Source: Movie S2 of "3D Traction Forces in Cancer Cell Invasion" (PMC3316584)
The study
The authors embed single human carcinoma cells in 3D collagen gels containing 1 µm fluorescent beads, track the beads in 3D between image stacks, and compute the elastic strain energy stored in the gel around each cell. They compare several carcinoma cell lines.

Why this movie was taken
It illustrates the drug step of the measurement. One isolated A-125 lung carcinoma cell in a collagen gel is shown at constant depth before and after cytochalasin D (4 µM), which disrupts the actin cytoskeleton; frames after addition are labelled "+ Cytochalasin D". Grey is the transmitted-light image (probably phase contrast, as stated for Movie S1). Coloured dots are the marker beads embedded in the gel; the printed key reads red -40 µm, green 0 µm, blue +40 µm, apparently depth relative to the plane shown (not explained in the text). Single panel. Scale bar 100 µm. No clock is printed and the frame interval is not given; the methods state at least 10 min of drug treatment before the second stack.

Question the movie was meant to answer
Do the cell and the surrounding beads change after cytochalasin D, and if so, where and in which direction?

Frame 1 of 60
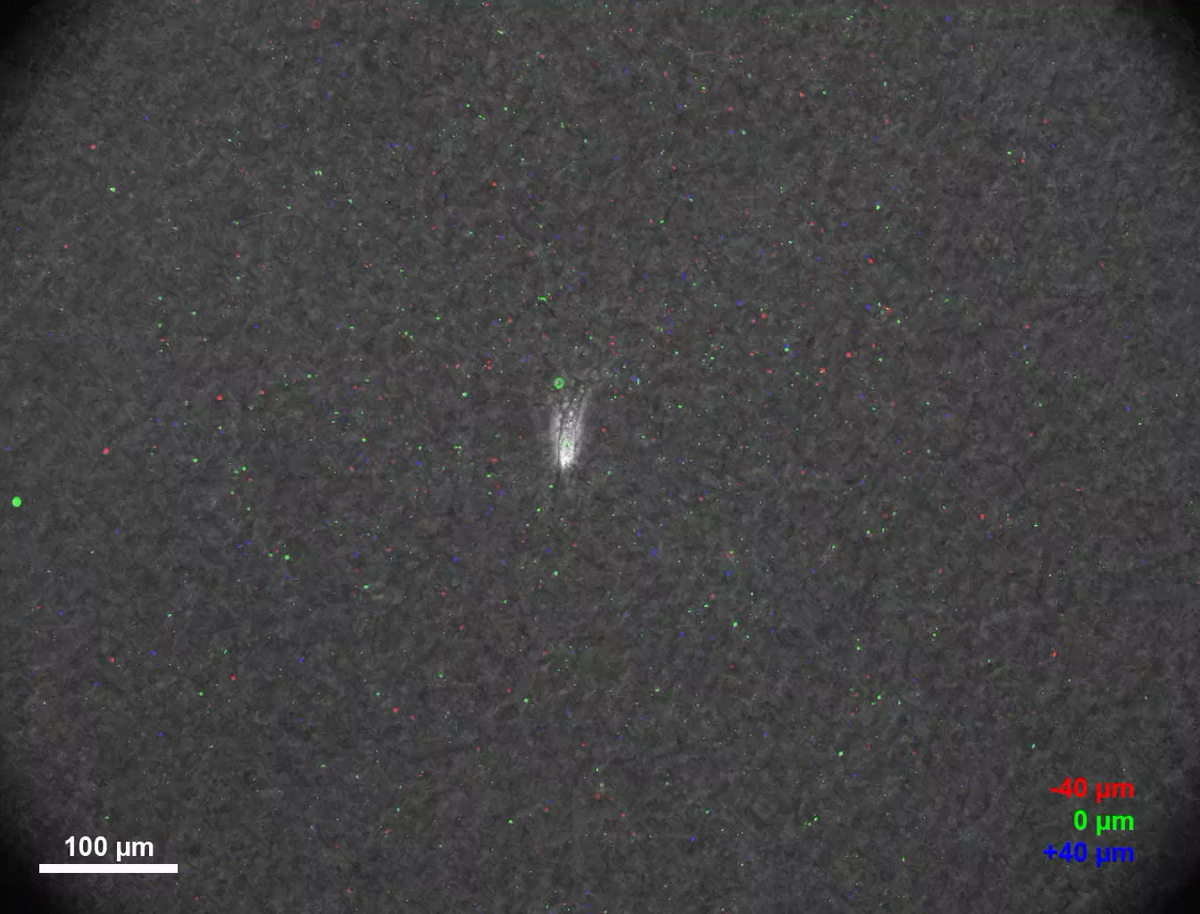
A single A-125 lung carcinoma cell sits in a collagen network that it can both grip and deform. In cells of this kind, integrins link collagen fibres to actin bundles, and myosin II pulls on those bundles, so contraction is passed into the matrix. The gel stores the pull as elastic strain, and the embedded beads report how far the matrix is displaced. Cytochalasin D caps actin filament barbed ends and disrupts the network that carries this tension. If the cell is pulling, the elastic part of the deformation should relax and nearby beads should move outward, mostly along the cell's axis. Any plastic remodelling of the collagen would remain.

The cell is still untreated, since no drug label is shown. It is strongly polarised: a spindle roughly 70 µm long and 25 µm wide, with a compact, bright body at one end, a faint thin extension beyond it, and a broader, apparently forked opposite end. This shape fits a cell anchored and tensed along its length, although shape alone cannot prove force or tell front from rear. Beads surround it in the cell's plane and at depths about 40 µm to either side, but one frame gives only their positions; the strain will show only once they move.

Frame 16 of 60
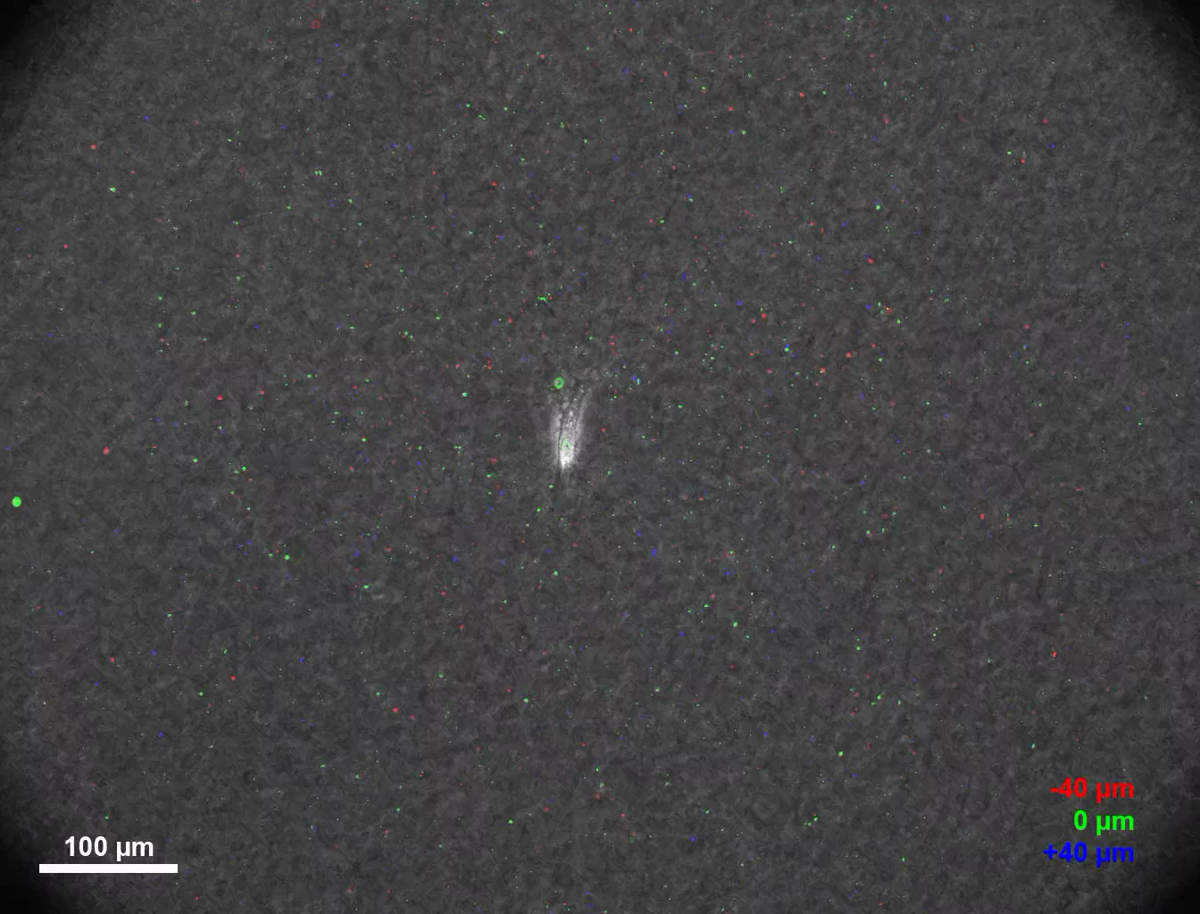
The untreated cell and its matrix do not visibly change: the spindle keeps its compact bright end and forked opposite end, and the beads next to it and far out in the gel hold their positions at all three depths. No drug label has appeared, so this is still the tensed reference state against which cytochalasin D will be judged.

A steady cell would fit a balance in which actomyosin pull is matched by the elastic resistance of the collagen, but an unloaded gel would look just as still, so the stillness does not show that force is present. Even fine cell texture is unchanged, so these frames probably repeat one pre-drug image. If so, they say nothing about how stable the cell's traction is over time.

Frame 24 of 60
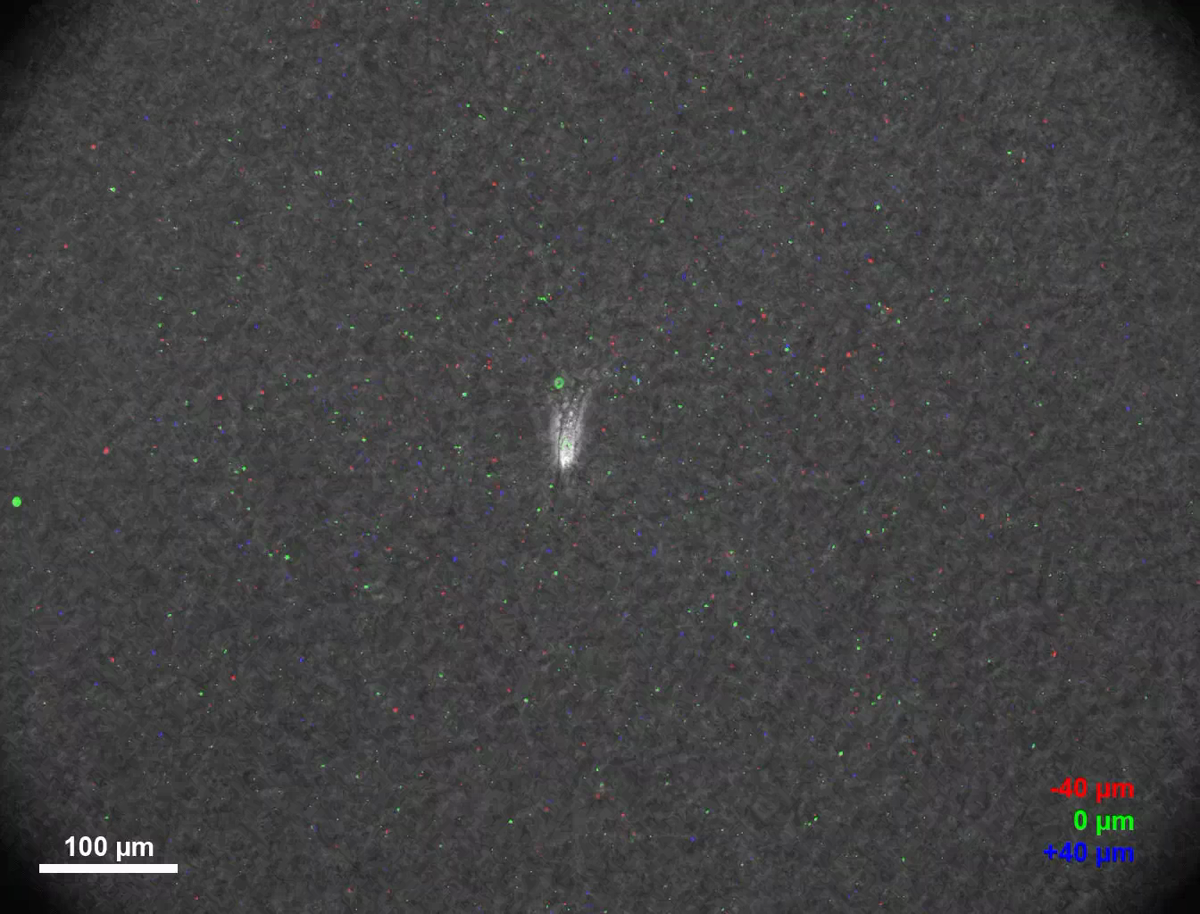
The cell and its matrix still show no visible change: the spindle keeps its outline, internal texture and forked end, and beads beside it and several hundred micrometres away hold their places at all three depths. No drug label has appeared, so the cell remains untreated and any traction it exerts is still loaded into the collagen.

Living cells at 37 °C normally shift vesicles and ruffle their edges within minutes, so texture this constant strengthens the earlier suggestion that one pre-drug image is being held. The stillness therefore reports neither steady traction nor its absence. It does give a fixed set of bead positions, with no visible drift even far from the cell, against which the post-drug positions can be compared. A release of cell tension should then shift beads most near the cell and less with distance, whereas stage drift would shift all of them together.

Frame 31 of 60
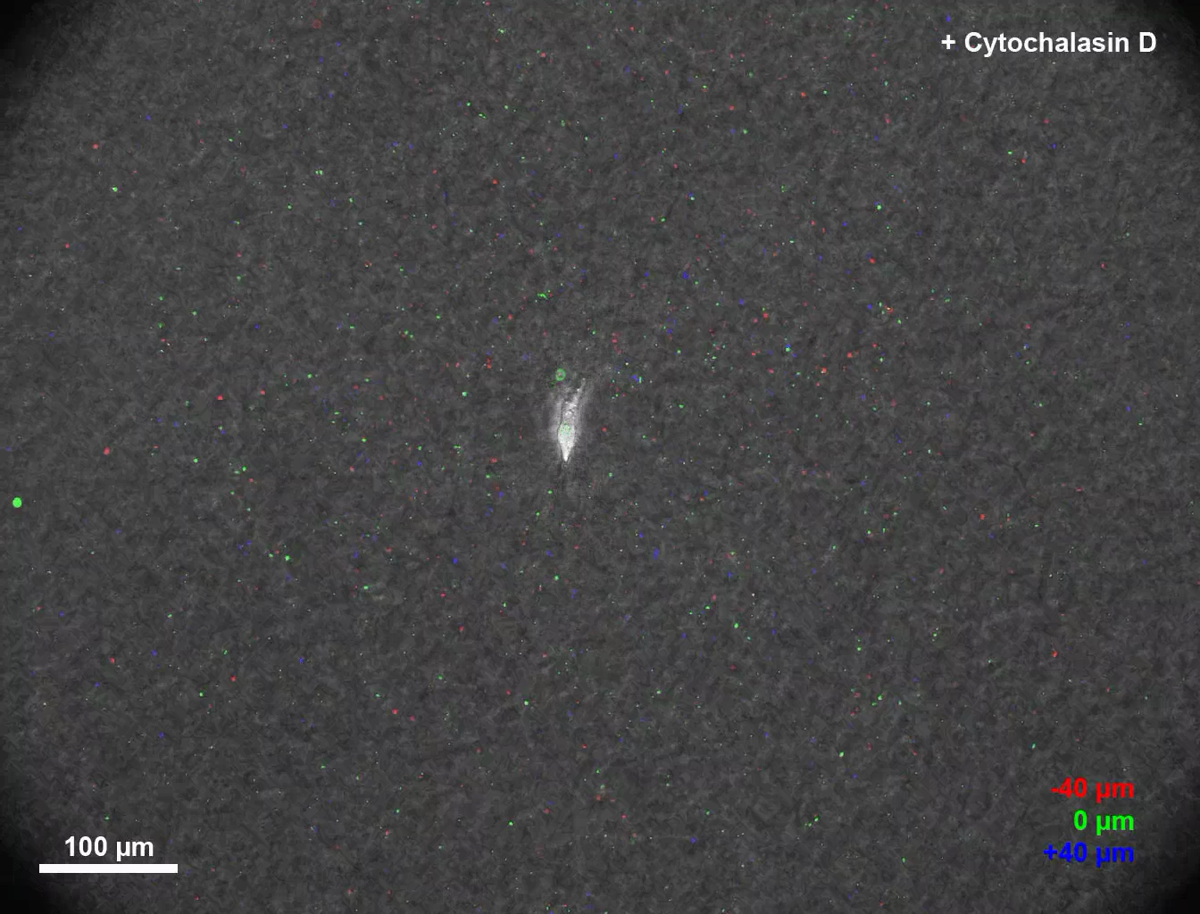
The collagen that the cell was pulling inward has sprung back, most likely because cytochalasin D, now labelled as added, has disrupted the actin carrying the tension; actin itself is not labelled. In-plane beads beyond the two ends move away from the cell in opposite directions, by up to about 6 µm next to the forked end and 4 µm beyond the bright end. The recoil reaches far along the axis: 220 to 340 µm off each end, nearly all beads still move outward by about 1 µm, whereas beads level with the cell's flanks move less than 1 µm. This opposed pattern cannot be stage drift, which adds only about 0.6 µm in one direction, and it shows that the untreated cell was contracting along its long axis. Beads in the layers 40 µm to either side recoil by up to 2 to 3 µm, so the strain extended in depth.

The cell's bright end has narrowed to a point and drawn back about 6 µm, opposite to the matrix beyond it, so its grip there has probably weakened. The marker-channel signal inside the body moved about 11 µm the same way. The gel is in the same focus as before, so this is a real change in the cell. The forked end moves outward by about 5 µm, as if still attached to the relaxing gel. The spindle persists, perhaps supported by microtubules and confinement; in other carcinoma cells in collagen, protrusions survived 3 h of cytochalasin B but retracted in colchicine (PMC3534040). The jump between states cannot give the speed of release.

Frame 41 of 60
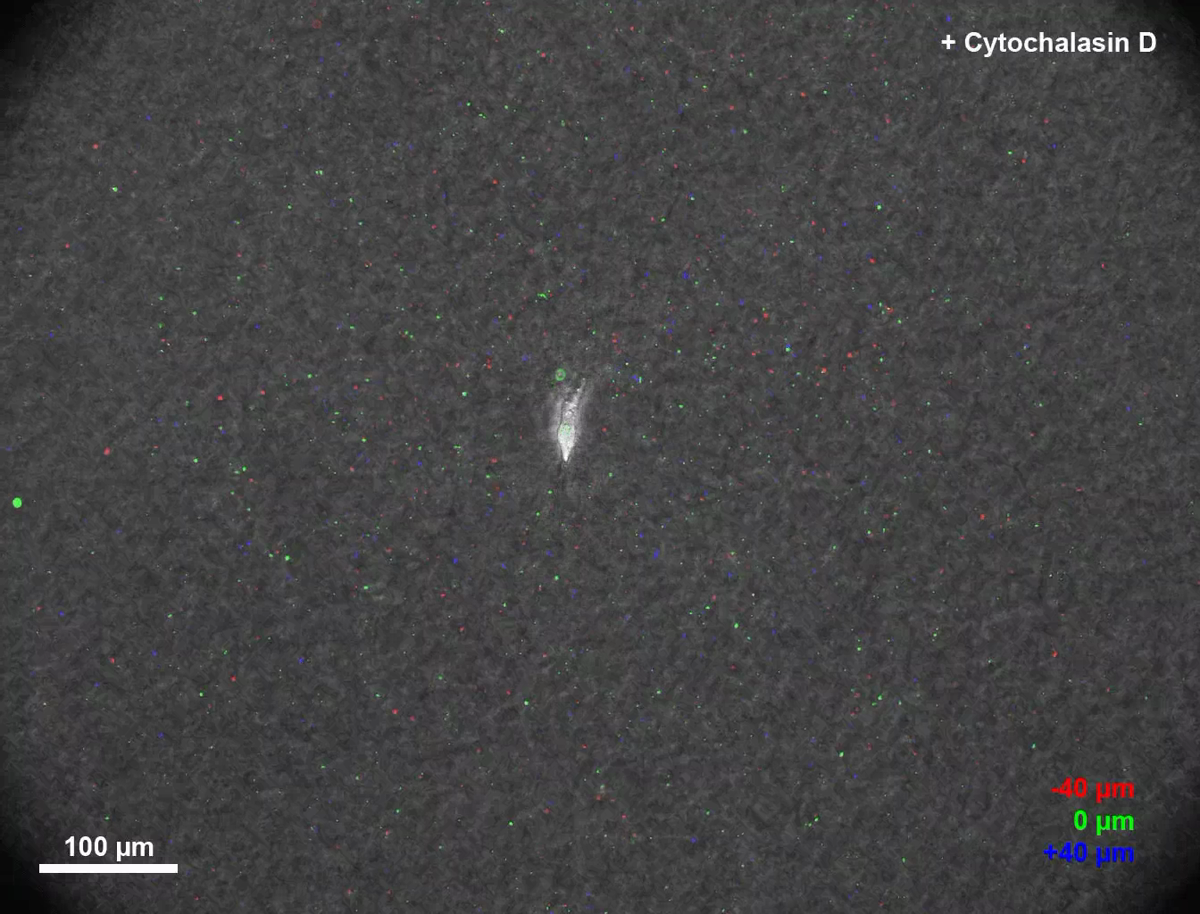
The drug-treated cell and its collagen do not visibly change further: the spindle keeps its pointed bright end and forked opposite end, and beads at all three depths keep the positions they reached after release. Because the cell's fine texture is also fixed, this is probably one post-drug image held on screen. It therefore serves as the relaxed reference, but cannot show that recoil had finished or that every bit of tension was lost.

If some actomyosin tension survived, the measured recoil would underestimate the original pull. Collagen that the cell had permanently rearranged would also stay displaced, and bead recoil cannot reveal it. In other work, breast carcinoma cells in collagen left part of the matrix deformation unrecovered even after the cells were lysed (PMC6472805), so the relaxed gel seen here need not be the gel's original, undeformed state.

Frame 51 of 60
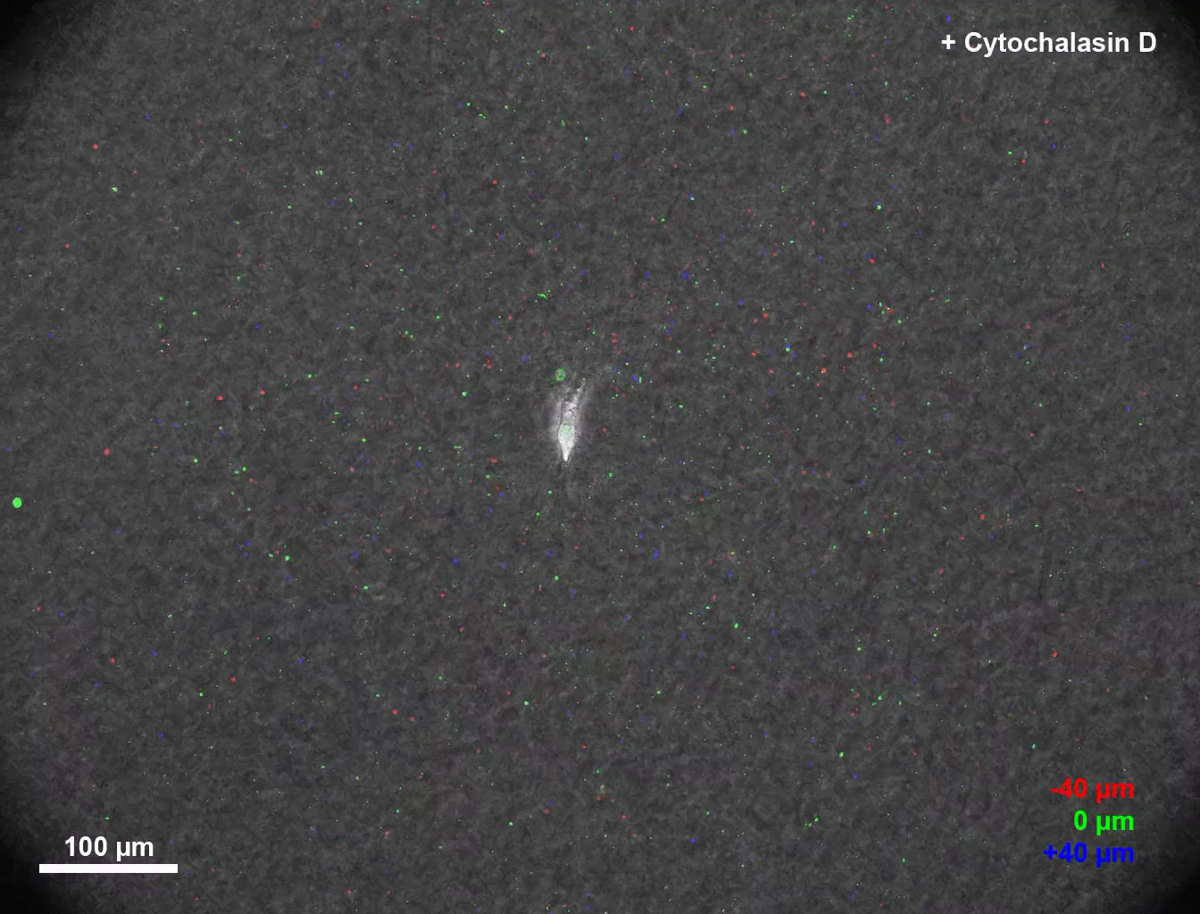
The drug-treated cell and the relaxed collagen show no further change. The spindle keeps its pointed bright end and forked opposite end, and beads near the cell, far away and in the other depth layers stay where they were after release. Since the cell's internal texture is also unchanged, this is most likely still the same held post-drug image, so it adds no evidence that recoil was complete or that the cell had stopped responding to cytochalasin D.

The lack of rounding needs the same caution. On flat substrates, many cells retract or become branched as cytochalasin D takes effect. Here the elongated form shows only that the cell had not collapsed when this stack was taken, not that it would keep its shape over longer treatment.

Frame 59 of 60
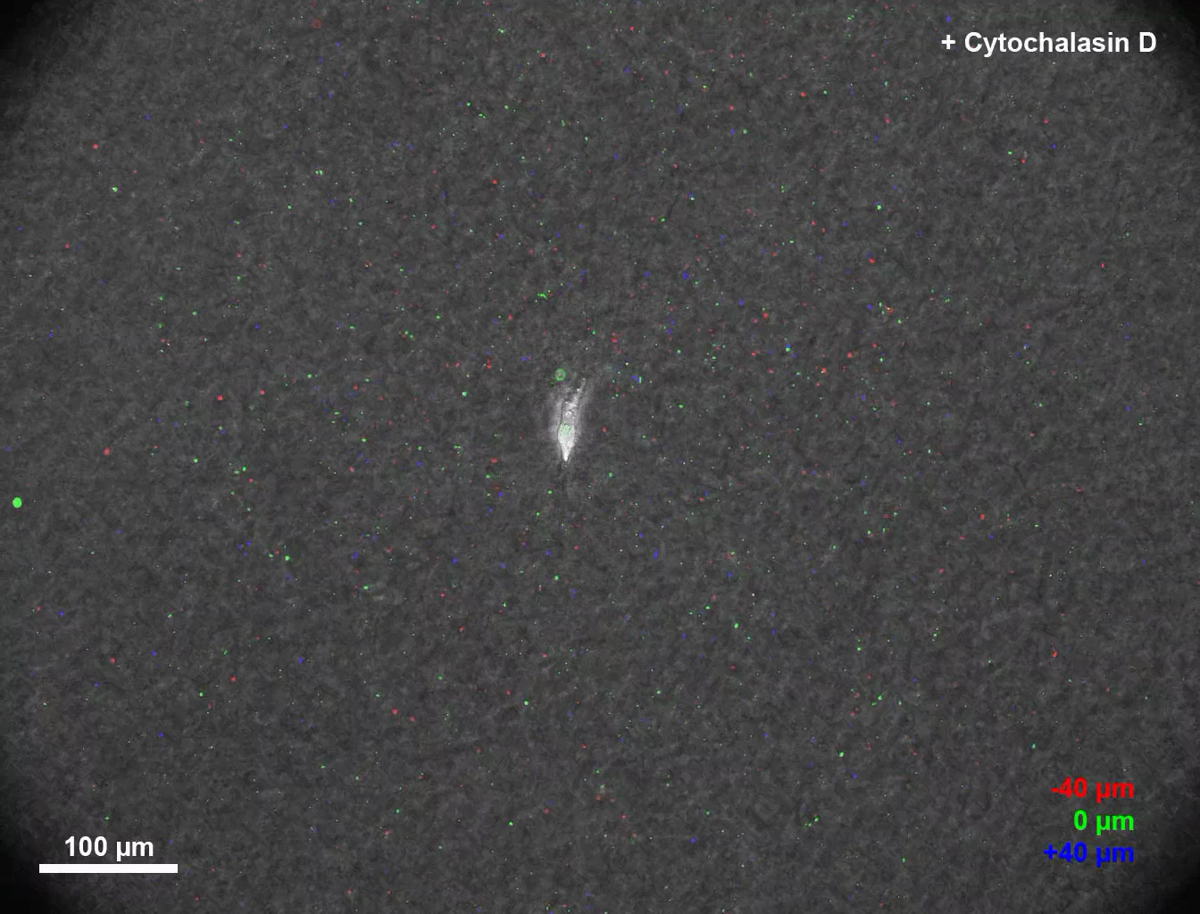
The drug-treated cell and the relaxed collagen stay unchanged to the end: the spindle keeps its pointed bright end and forked opposite end, and beads near and far hold their post-release positions in all three depth layers. This still looks like one held post-drug image, so the movie effectively compares two states, tensed and relaxed, and gives no time course.

One alternative explanation for the outward bead shift is that the cell swelled and pushed on the gel. That fits poorly, because the bright end drew back while the matrix beyond it moved away, and beads beside the cell moved least. Loss of a lengthwise pull explains both better. The displacement shows where collagen was elastically loaded, mainly off the two ends; turning it into strain energy also needs the gel's stiffness and the full 3D bead field, which these planes only sample.

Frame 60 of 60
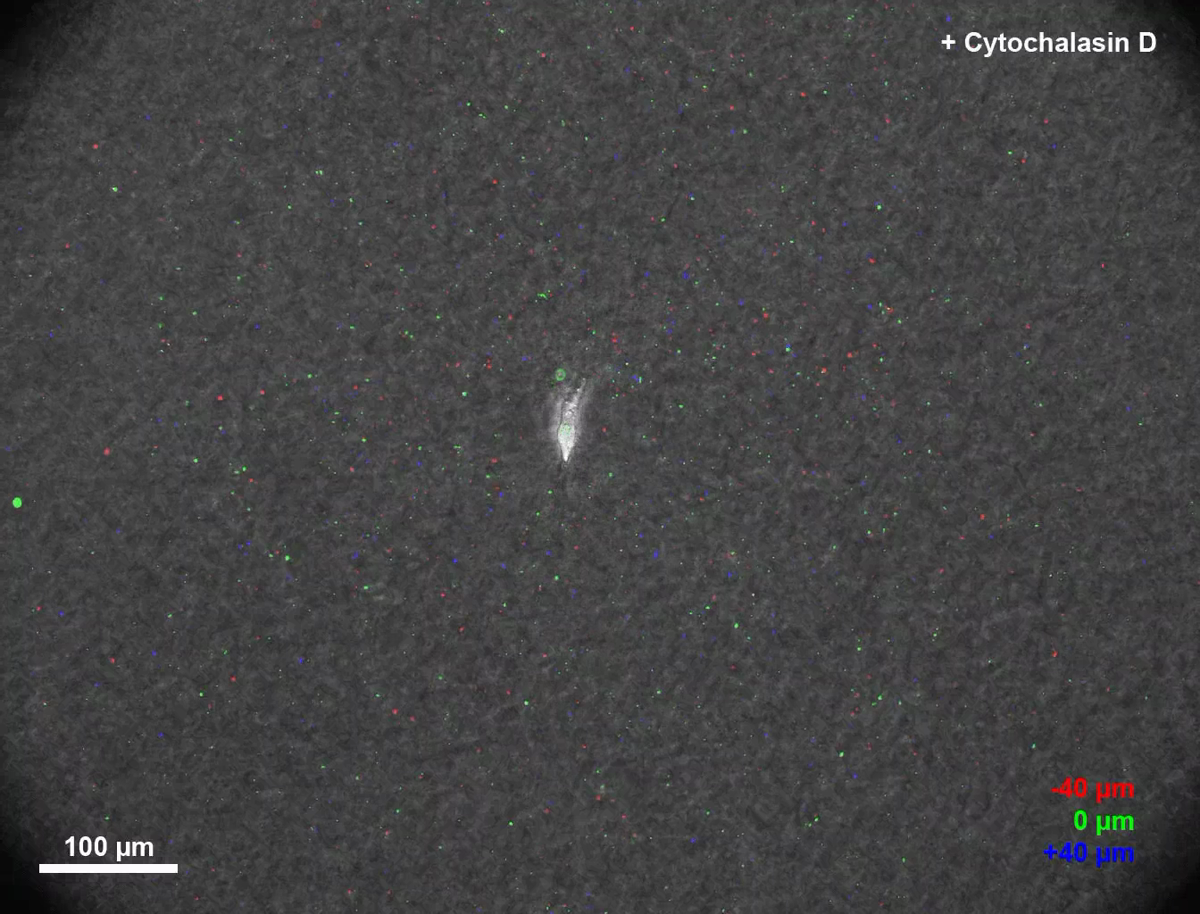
The drug-treated cell and the relaxed collagen do not change in this last step: the spindle keeps its pointed end and forked end, and beads near and far stay where the recoil left them. The movie therefore ends on the same post-drug state and adds nothing about how fast or how completely tension was lost.

Across the whole movie, the answer is that the cell kept its spindle form but narrowed and drew back its bright end, while the matrix off both ends moved outward along the cell's long axis, from 4 to 6 µm close by to about 1 µm some 300 µm away. This is expected if the untreated cell had been pulling collagen inward from both ends. One limit remains: this is one cell with no untreated control over the same interval, so a spontaneous drop in contraction cannot be strictly excluded. Cytochalasin D is still the likelier cause, and because it disrupts actin broadly, the recoil cannot separate loss of myosin pull from loss of the actin link to adhesions.

